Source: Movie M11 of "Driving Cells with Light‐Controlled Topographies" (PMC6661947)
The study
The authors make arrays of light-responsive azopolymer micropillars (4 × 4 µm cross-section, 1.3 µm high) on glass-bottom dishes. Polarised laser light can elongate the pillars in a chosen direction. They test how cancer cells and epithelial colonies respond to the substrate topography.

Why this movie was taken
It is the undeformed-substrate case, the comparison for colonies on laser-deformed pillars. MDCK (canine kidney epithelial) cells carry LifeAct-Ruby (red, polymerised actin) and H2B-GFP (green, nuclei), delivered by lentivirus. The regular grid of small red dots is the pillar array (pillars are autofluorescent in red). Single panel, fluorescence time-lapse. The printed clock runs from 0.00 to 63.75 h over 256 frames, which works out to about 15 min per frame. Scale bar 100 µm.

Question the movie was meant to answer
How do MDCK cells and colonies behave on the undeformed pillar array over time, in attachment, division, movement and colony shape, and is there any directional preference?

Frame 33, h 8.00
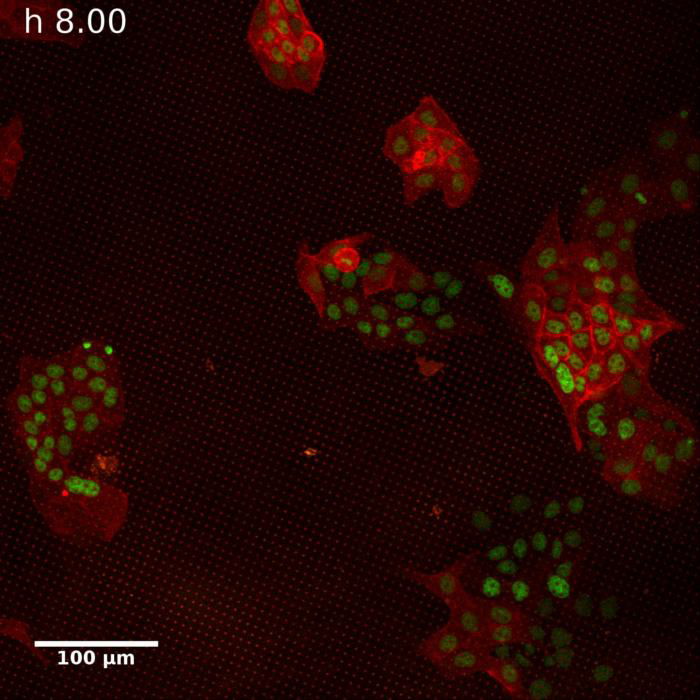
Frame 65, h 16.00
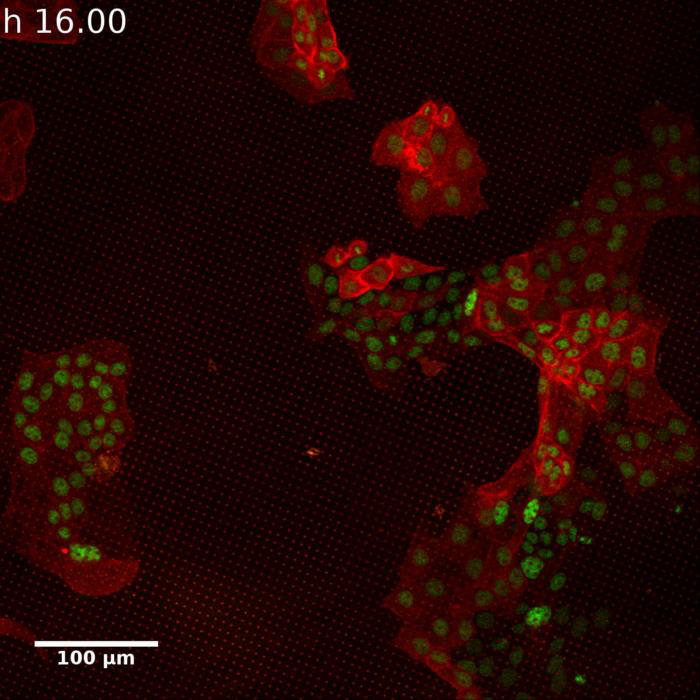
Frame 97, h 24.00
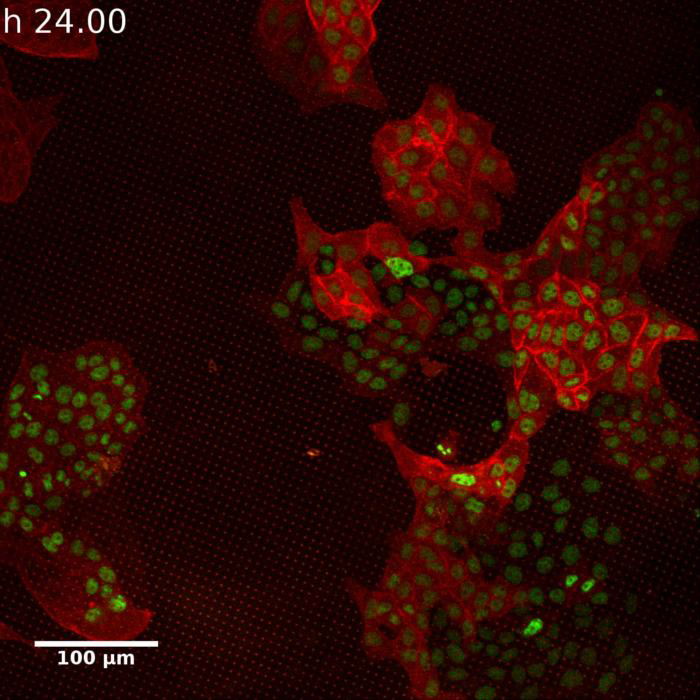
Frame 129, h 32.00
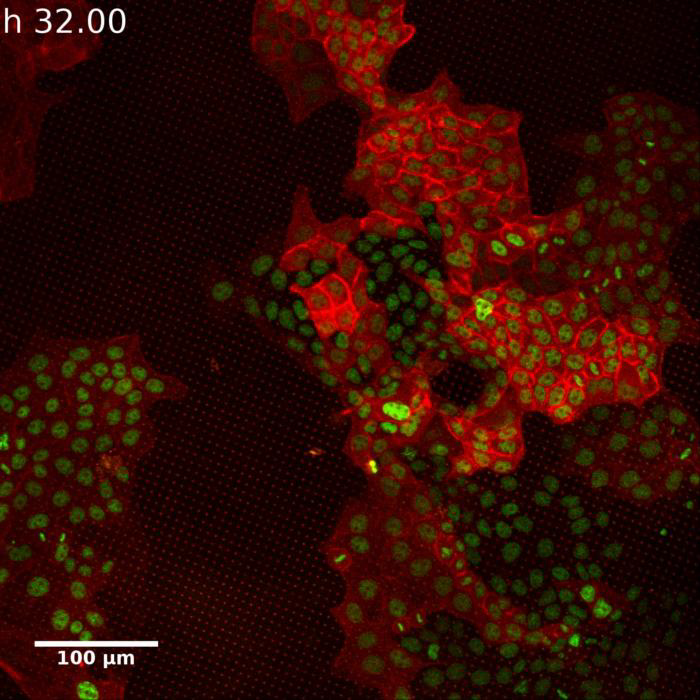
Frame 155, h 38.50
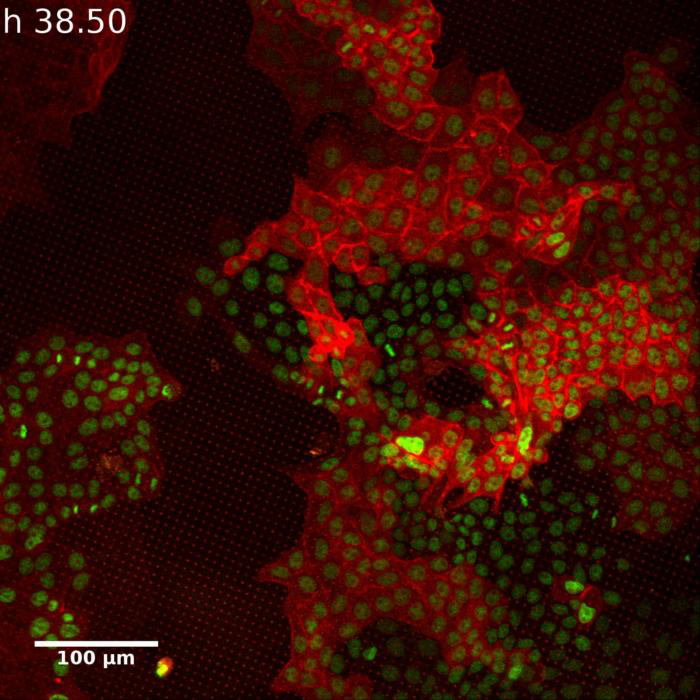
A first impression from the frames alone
Cells with large or unusually H2B-bright nuclei recur at advancing tips. Seen: the left colony's leading lamella carries two bright nuclei; a bright nucleus sits at the right-hand colony tip that approaches the central island; bright nuclei line the strand tip; and the lobed-nucleus cell leads a thin LifeAct-rich tether. The notes treat these as separate stories. Known: polyploid leader cells have been described in zebrafish epicardial regeneration. Inference: binucleate or polyploid MDCK cells may be favoured as leaders because they are large and contractile. Uneven H2B-GFP expression and the visibility of bright cells are serious alternatives.

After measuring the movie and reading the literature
Bright nuclei at colony tips: few cases, no rule
A few cells with unusually bright or double nuclei do sit at the front of spreading kidney-cell colonies, but such nuclei are no commoner at colony edges than elsewhere (116 sightings against about 135 expected), and a weak excess at the fastest fronts comes from too few cells to make a rule.

The claim needs DNA content and a test of induced binucleate cells; neither exists in these files. Brightness and outline area are proxies only.

The first reader saw large or H2B-bright nuclei at several advancing fronts and suggested that polyploid MDCK cells may be favoured as leaders. The cells are real. The general rule is not shown.

In the left colony two abutting bright nuclei stay behind a broad lamella for about 24 h, with no division seen. One binucleate cell is a natural reading, unproved. It was not the foremost cell at first: at frames 1-23 a LifeAct-positive cell without a clear H2B nucleus lies ahead.

The right-hand tip cell and the lobed tether cell, listed separately, are probably one cell. It holds the tip to frame 78, dims and rounds out of focus, returns by frame 90, wanders through other clones, enters the tether, and condenses at 221-224. During the tether phase it moves inside a monolayer. Its dimming also shows that apparent H2B depends on focus.

I compared every nucleus in every fourth frame to frame 190 with its 12 neighbours. Bright nuclei are not enriched at free edges: 116 observations against 134.6 expected. Edge nuclei are larger but dimmer, which flattening explains.

One measurement favours the first reader. Edge nuclei gaining most ground include 26 bright observations against 12.1 expected. The left pair supplies 11. Without it the count is 14 against 9.2, but at the strictest brightness cut still 13 against 5.8. These are 13 track fragments, mostly in two colonies, and at least one is a detached round body. The excess is absent after frame 128, the rank correlation is 0.08, and the five largest advances belong to ordinary nuclei. A modest effect stays open.

In M12, on deformed pillars, ground gained is unrelated to nuclear area or H2B across 339 edge observations. It is one labelled colony without comparable outliers, so a weak test.

Uneven lentiviral expression is the simplest cause of brightness: H2B-bright cells tend to be LifeAct-bright, and two viruses were used. A large nucleus in the left colony stayed interior and divided, so size alone did not make a leader.

The text passages read, Figure 3 and the supplement text report neither leaders nor ploidy. Cell-cycle-slowed leaders eliminated after closure are already described. What remains is one roaming cell, with no marker. A DNA dye and a p53 reporter would test it.

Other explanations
(a) Large, polyploid or binucleate cells favoured as leaders, a modest effect: about 25%. For: left pair leads about 24 h without visible mitosis; 13 vs 5.8 at >3x after removing it. Against: edge ratio 0.86, Spearman 0.08, excess absent after frame 128, M12 null, five largest advances by ordinary nuclei; no DNA measure. (b) Stressed, cell-cycle-arrested leader cleared on closure: about 20% for the roaming cell alone; it overlaps the other readings. For: no division seen; condenses after local closure. Against: one death, no marker, long wandering inside confluent sheet. (c) Focus: real contributor, not the whole; the tip cell dims and re-brightens between frames 77 and 90. (d) Larger cells own more edge: small; density matching moves 12.1 expected to 14.0. (e) Cell fusion: under 5%; none seen.

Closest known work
PMC9091983 (opened), nearest: commentary on Kozyrska et al. 2022. Leaders in injured epithelial monolayers raise p53/p21, slow their cell cycle, lead, and are eliminated by competition after closure; it also describes epicardial regeneration led by cytokinesis-impaired cells, citing Cao et al. 2017. Same: a front cell not seen to divide (left pair) and a roaming cell that condenses after closure. Differs: markers and wounding there, none here. What is left as new is only one cell's long wandering through a closing, confluent sheet. PMC5645043 (Cao et al. 2017; attempted, a check, not in the open collection): known only through that commentary. PMC6110746 (abstract only): followers' forces select leaders; a rival needing no special ploidy. PMC7860123 (abstract only): wound-induced polyploidy in fly epithelium; repair, not leading. The Kozyrska paper was searched for and not found in the open collection.

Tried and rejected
Edge distance under 25 px plus convexity as the tip measure: too few tip nuclei, and leaders' nuclei sit behind wide lamellae; replaced by nearest-nucleus assignment of edge and newly gained area. Naive permutation p values are reported but not relied on, because the same cells are resampled. Automatic tracking of both named cells failed (backward stopped at frame 174; forward jumped to other nuclei). First cover mask mis-called the bottom-left glow; corrected, with residual slivers. Watershed can split or merge pairs. Detached round bodies were not removed from the top-advancing set; at least one entered it. No track-level permutation was done.

